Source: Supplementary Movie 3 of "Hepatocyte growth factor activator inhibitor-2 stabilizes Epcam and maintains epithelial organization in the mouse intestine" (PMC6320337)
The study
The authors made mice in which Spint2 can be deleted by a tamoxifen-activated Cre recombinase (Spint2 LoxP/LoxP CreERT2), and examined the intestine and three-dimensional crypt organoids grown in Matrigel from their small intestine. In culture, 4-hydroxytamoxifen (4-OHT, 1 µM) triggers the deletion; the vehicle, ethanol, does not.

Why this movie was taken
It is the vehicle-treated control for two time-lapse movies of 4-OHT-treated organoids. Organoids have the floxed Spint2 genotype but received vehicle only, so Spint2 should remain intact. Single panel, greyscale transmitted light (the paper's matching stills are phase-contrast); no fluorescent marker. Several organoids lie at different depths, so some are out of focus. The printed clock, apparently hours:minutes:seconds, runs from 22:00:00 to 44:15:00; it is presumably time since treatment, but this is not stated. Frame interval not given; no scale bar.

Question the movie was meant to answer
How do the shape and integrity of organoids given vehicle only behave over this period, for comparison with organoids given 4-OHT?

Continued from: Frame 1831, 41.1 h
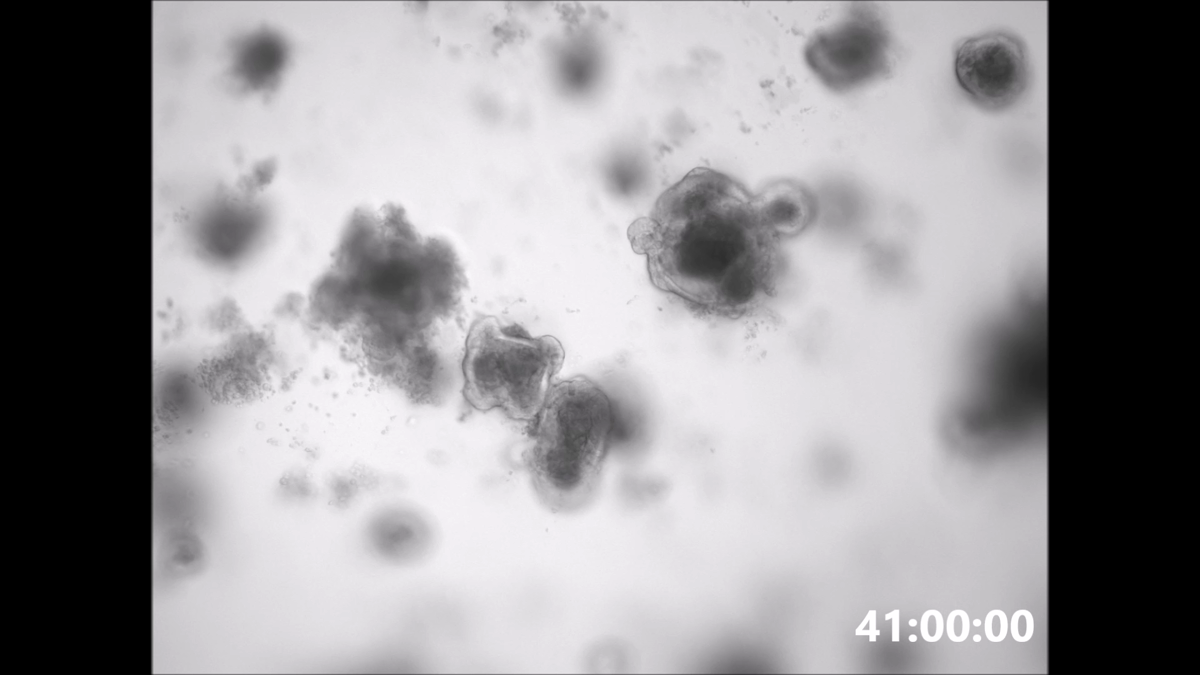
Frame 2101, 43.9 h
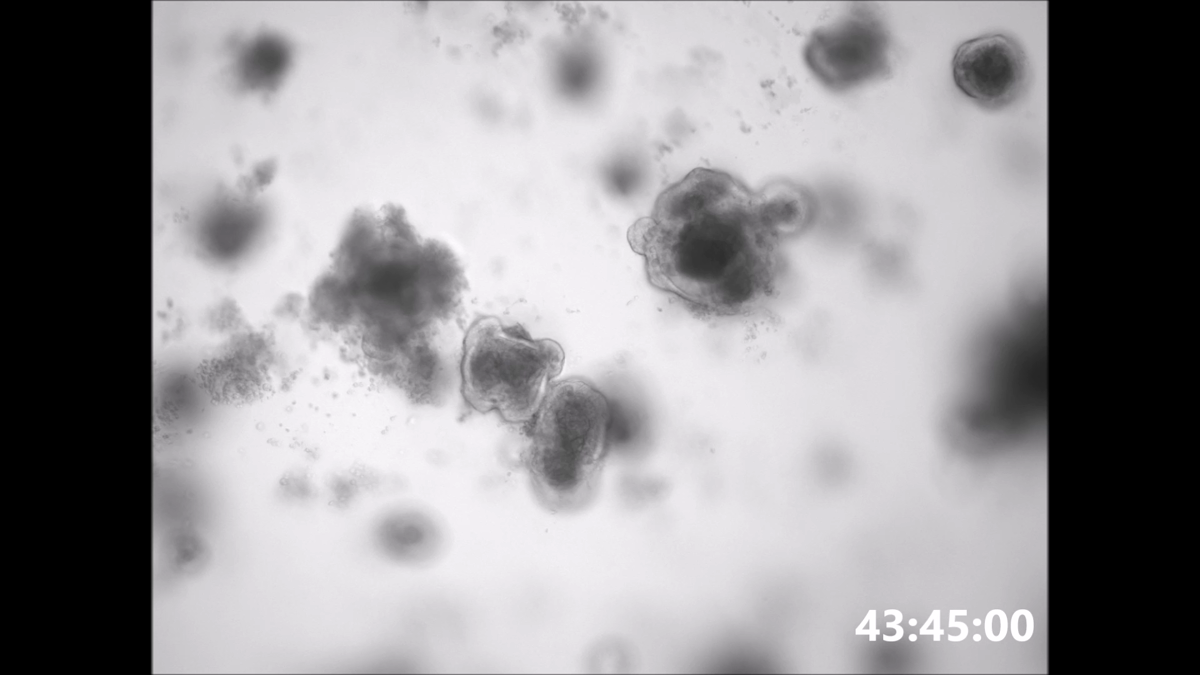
The vehicle-treated epithelium reverses part of its recent folding and remains closed. In the four-lobed organoid, the indented outer flank gradually smooths into a shallow outward curve, while the notch between the upper lobes keeps its dark material and the lower edge stays creased. Local relaxation of actomyosin tension or modest refilling of the lumen could do this. The earlier tightening was therefore at least partly reversible, as expected of a living, sealed sheet rather than one breaking down.

The upper organoid's smallest bud regains a smoother outline while joining the body more broadly. Its round side bud looks smaller and less distinct late in the interval; it may have lost fluid, but defocus is as likely. The elongated organoid stays a compact oval, and the ragged neighbour barely changes.

Nearly 22 hours of clock time have brought bud loss and reshaping but no clear rupture or fresh scattering in the focused organoids. For comparison with 4-OHT, loss of closure is thus more telling than rounding alone. This control cannot by itself show that Hai-2 maintains closure.

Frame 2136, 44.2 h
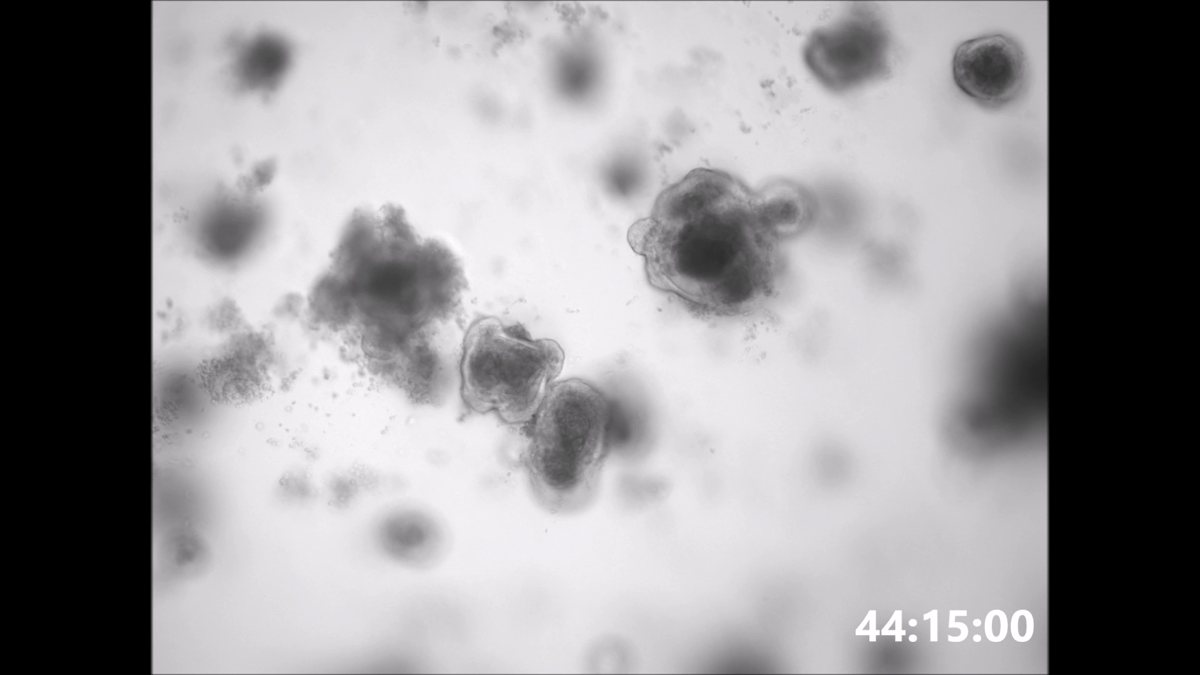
The vehicle-treated epithelium holds its shape over this last half hour. The four-lobed organoid keeps its notch and its smoothed outer flank, the elongated organoid remains a compact oval, and the upper organoid keeps both small buds, with no contents escaping. Over so short a time, this says only that the sheets are not rupturing quickly. The bud absorption and refolding seen earlier took hours, so they may simply have paused or be too slow to register here.

At the ragged neighbour's lower edge, the smooth curved wall of the small pocket is still present, fainter than at the start but in nearly the same place. A piece of its epithelium has therefore probably survived the whole recording. The loose cells or fragments around it stay in place.

The control thus ends with closed but remodelled organoids. That fits intact Hai-2, but any protective role has to come from the 4-OHT comparison.

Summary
Each organoid is a closed intestinal epithelium whose crypt-like buds normally supply cells to a central body that sheds old ones into the lumen. Junctions and matrix adhesion must hold through this turnover; intact Hai-2, by restraining membrane proteases, is thought to help. From 22 to 24.3 h the focused organoids kept mostly distinct buds and necks. From about 26.5 h the elongated organoid's neck opened, roughly doubling in width by 32.6 h; its overall length began to fall only after about 30 h, and by 38.3 h its bud had merged into a compact oval. Meanwhile the upper organoid's lower bud joined its body, and its outline grew by roughly 10 to 20% by the end. The four-lobed organoid swelled until about 35 h, folded and shrank by 41.1 h, then partly recovered. Lumen fluid pushing on necks that had lost tension, followed by contraction along the wall, probably drove this. The lumens darkened throughout, probably as shed cells collected. The upper organoid kept two small buds to 44.2 h, one less distinct. No wall visibly ruptured. One large neighbour was already ragged at the start, but a smooth-walled pocket persists at its edge.

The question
The movie answers the question partly. Focused vehicle-treated organoids stay closed but do not keep their shape: distinct buds at 22.0 and 24.3 h give way to broader, compact forms at 32.6 and 38.3 h, without clear new scattering of cells by 44.2 h. A few specks beside the upper organoid's withdrawing lower pole are probably uncovered debris. In the paper's first 4-OHT movie, organoids also draw in buds and round up, but a small one bursts between 23 and 24 h and larger ones lose their smooth walls and crumble by 33 h. Loss of buds alone is therefore a poor sign of Spint2 deletion; rupture or cell dispersal is more telling. Only three organoids can be followed well, focus varies, part of the upper organoid's edge is blurred late, and small leaks or individual cell deaths would escape notice. Spint2 status is not measured.

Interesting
First, vehicle-treated organoids absorb buds and show no clear new ones. In other work, mature crypts resist lumen inflation unless myosin is blocked (PMC11999871), so bud-holding tension has probably fallen here, perhaps through declining stem-cell support, ageing culture, ethanol or imaging. I am fairly sure of the retraction, not the cause. Untreated and unimaged controls, fresh medium, Lgr5 and lysozyme staining and a myosin reporter would help.

Second, bud fate is local: within the upper organoid, the lower bud merges while two small buds persist. Neck width, cell composition or matrix contact may decide. I am fairly sure of the difference, though depth affects how the round bud looks. Three-dimensional imaging with actomyosin and lineage reporters could test it.

Third, a smooth-walled cavity around the ragged neighbour's dark core comes into view by 25 h, widens and is lost again before 29.8 h, perhaps a surviving epithelium filling and emptying once. My confidence is low because movement through focus could do this. Z-stacks with membrane and viability dyes, plus CFTR inhibition, could separate these explanations.

